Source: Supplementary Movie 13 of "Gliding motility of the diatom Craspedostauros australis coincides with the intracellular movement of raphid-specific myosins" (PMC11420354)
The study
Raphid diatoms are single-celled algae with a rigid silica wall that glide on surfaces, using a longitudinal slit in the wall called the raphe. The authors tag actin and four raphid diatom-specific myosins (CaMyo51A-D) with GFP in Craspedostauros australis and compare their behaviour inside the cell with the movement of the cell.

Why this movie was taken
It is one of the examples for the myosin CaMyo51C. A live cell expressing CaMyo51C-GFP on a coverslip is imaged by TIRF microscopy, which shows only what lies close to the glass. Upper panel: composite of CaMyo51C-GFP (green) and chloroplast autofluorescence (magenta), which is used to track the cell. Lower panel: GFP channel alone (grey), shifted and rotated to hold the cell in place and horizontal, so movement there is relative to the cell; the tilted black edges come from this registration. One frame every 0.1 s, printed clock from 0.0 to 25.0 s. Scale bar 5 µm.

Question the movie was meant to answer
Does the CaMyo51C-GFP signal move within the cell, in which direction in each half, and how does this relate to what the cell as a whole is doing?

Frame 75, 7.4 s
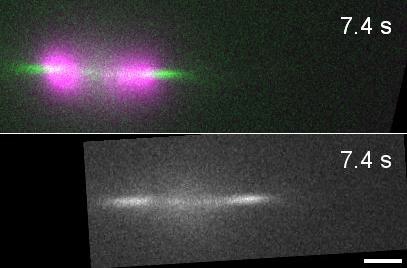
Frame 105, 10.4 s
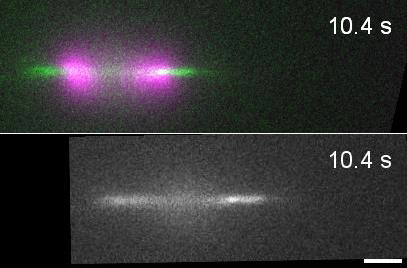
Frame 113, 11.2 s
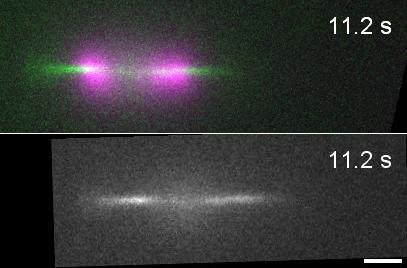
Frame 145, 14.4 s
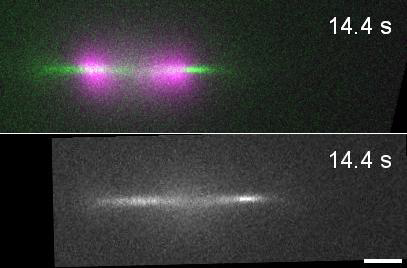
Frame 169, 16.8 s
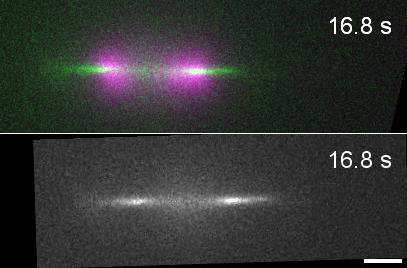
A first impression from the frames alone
The bright and dim halves swap within about 0.3 s, and the leading half dims in bursts of either direction. Seen: at 10.4 s the leading half holds the bright patch and the trailing half is dim; by 10.7 s the trailing half has the sharper, brighter patch and the leading half has faded, and this lasts to about 12.1 s. At 0.7-1.3 s, gliding the other way, the other half is leading and it fades. Tilting of the rigid cell in the TIRF field is the obvious explanation. However, the chloroplast of the newly bright trailing half does not brighten with it and, if anything, looks smaller and dimmer than at 10.0 s. Inference: part of the swap may be real redistribution or recruitment of motor to the trailing branch, perhaps linked to which branch carries load.

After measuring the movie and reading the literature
Brightness swap: probable lift plus known myosin movement
In one lurch of this gliding diatom the front half of its motor-protein signal dims abruptly while the back half gains almost no light overall; this is not motors being recruited to the back, and most likely is the front lifting off the glass on top of an inward motor movement that the authors already plotted.

No height marker exists for this movie, so whether the dimming is lift or true motor loss cannot be decided. What can be tested is the claim that motor was recruited to the trailing branch, and that fails.

A raphid diatom is a rigid, curved box (Fig. 1h), so in TIRF any rocking changes the brightness of each end. I tracked the chloroplasts and measured GFP along the raphe in the unregistered panel. Half of the swap near 10.5 s is there: the leading half steps down by about 15%, four times the usual scatter, and about 24% in the patch zones. The trailing half does not gain: its step is within noise and its fitted gain is 0.99-1.00. Its peak is brighter because the patch moves inward and sharpens while its outer part fades. The trailing chloroplast does not dim once the position trend is removed.

The burst at 0.7-1.3 s, gliding the other way, looks like rocking: graded from end to end, tilt R2 0.92, with a dip in the leading chloroplast. But four of seven velocity excursions show no leading dip, and without the first the correlation with velocity vanishes. "Leading half dims in either direction" rests on two events in one cell.

At the swap the cell was jolted: its axis swung 3 degrees and back, and the raphe moved sideways by about 0.13 um and stayed there. GFP-actin in Movie 1, a static control, also steps down in its leading half alone, then recovers. In Movie 12 both halves fall after the reversal, the leading half most, with a tilt-like profile. The full swap repeats in 0 of 4 movies.

Against my reading: the actin step is only half as large, the leading half of our cell does not recover by 12-13 s, and tilt alone fits poorly (R2 0.52-0.61), although it fits the actin dip no better (0.60). Patch movement began before the jolt. Some motor loss from the leading raphe, or transport alone, is therefore not excluded.

The source paper plots this event: Fig. 6a marks inward movement in both halves with arrows at 9-10.5 s and reads it as opposing forces. It also warns of varying bundle height and filters out z-jump stripes. A later study of this species shows either raphe branch losing contact.

Seen: one-sided dimming, no trailing gain, inward patches, a jolt. Inferred: that lift or roll caused the dimming.

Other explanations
1. Motor recruited to the trailing branch (about 4%). For: its peak sharpens and brightens. Against: total trailing light unchanged, gain 0.99-1.00.
2. CaMyo51C detaches or leaves the TIRF layer in the leading half, beyond any lift (about 20%). For: step twice the largest actin step; no early recovery; loss continues to 11.3 s as the patch moves inward. Against: coincides with a yaw jolt and lateral raphe shift; actin can also step on one side. Not excluded.
3. Lateral transport alone (about 10%). For: inward shifts, earlier than the step. Against: leading half still needs gain about 0.8; adding a shift raises R2 only 0.72 to 0.78.
4. Illumination gradient, bleaching or registration (about 1%). Against: seen in the unregistered panel with my own tracking; background steady at 10.0-10.9 s.

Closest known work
PMC11420354 (source, opened): same event in Fig. 6a, inward myosin movement, TIRF height caveat. PMC13056149 (opened): same species by interference reflection; one raphe branch loses and regains contact, traction may be lost in the leading or trailing raphe, regained contact often accompanies reversals. Differs: no myosin imaging in the passages read. PMC11962607 (opened): other diatoms pivot about the trailing end when partly adhered and tilt out of plane; no motors. Left as new: only the per-half intensity numbers for this one cell.

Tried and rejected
Rule "leading half dims in every burst": rejected (4 of 7 excursions do not; p 0.07, 0.63 without the first). Chloroplast as height marker at the swap: uninformative. Poor tilt fit as proof of redistribution: rejected, static actin fits equally poorly. Automatic regions for other movies were wrong and crashed; replaced by hand-set ones. Movie 5 velocity near 5 s in a check is a tracking failure, not used. Gain-plus-shift does not cleanly separate transport from tilt. Movie 14 drops are a periodic flicker shared by both halves. Movie 12 dark bands at 14.5 and 17.7 s hit both halves, the left more (-0.27/-0.07 and -0.21/-0.12); 51B is a motor, so only supportive.

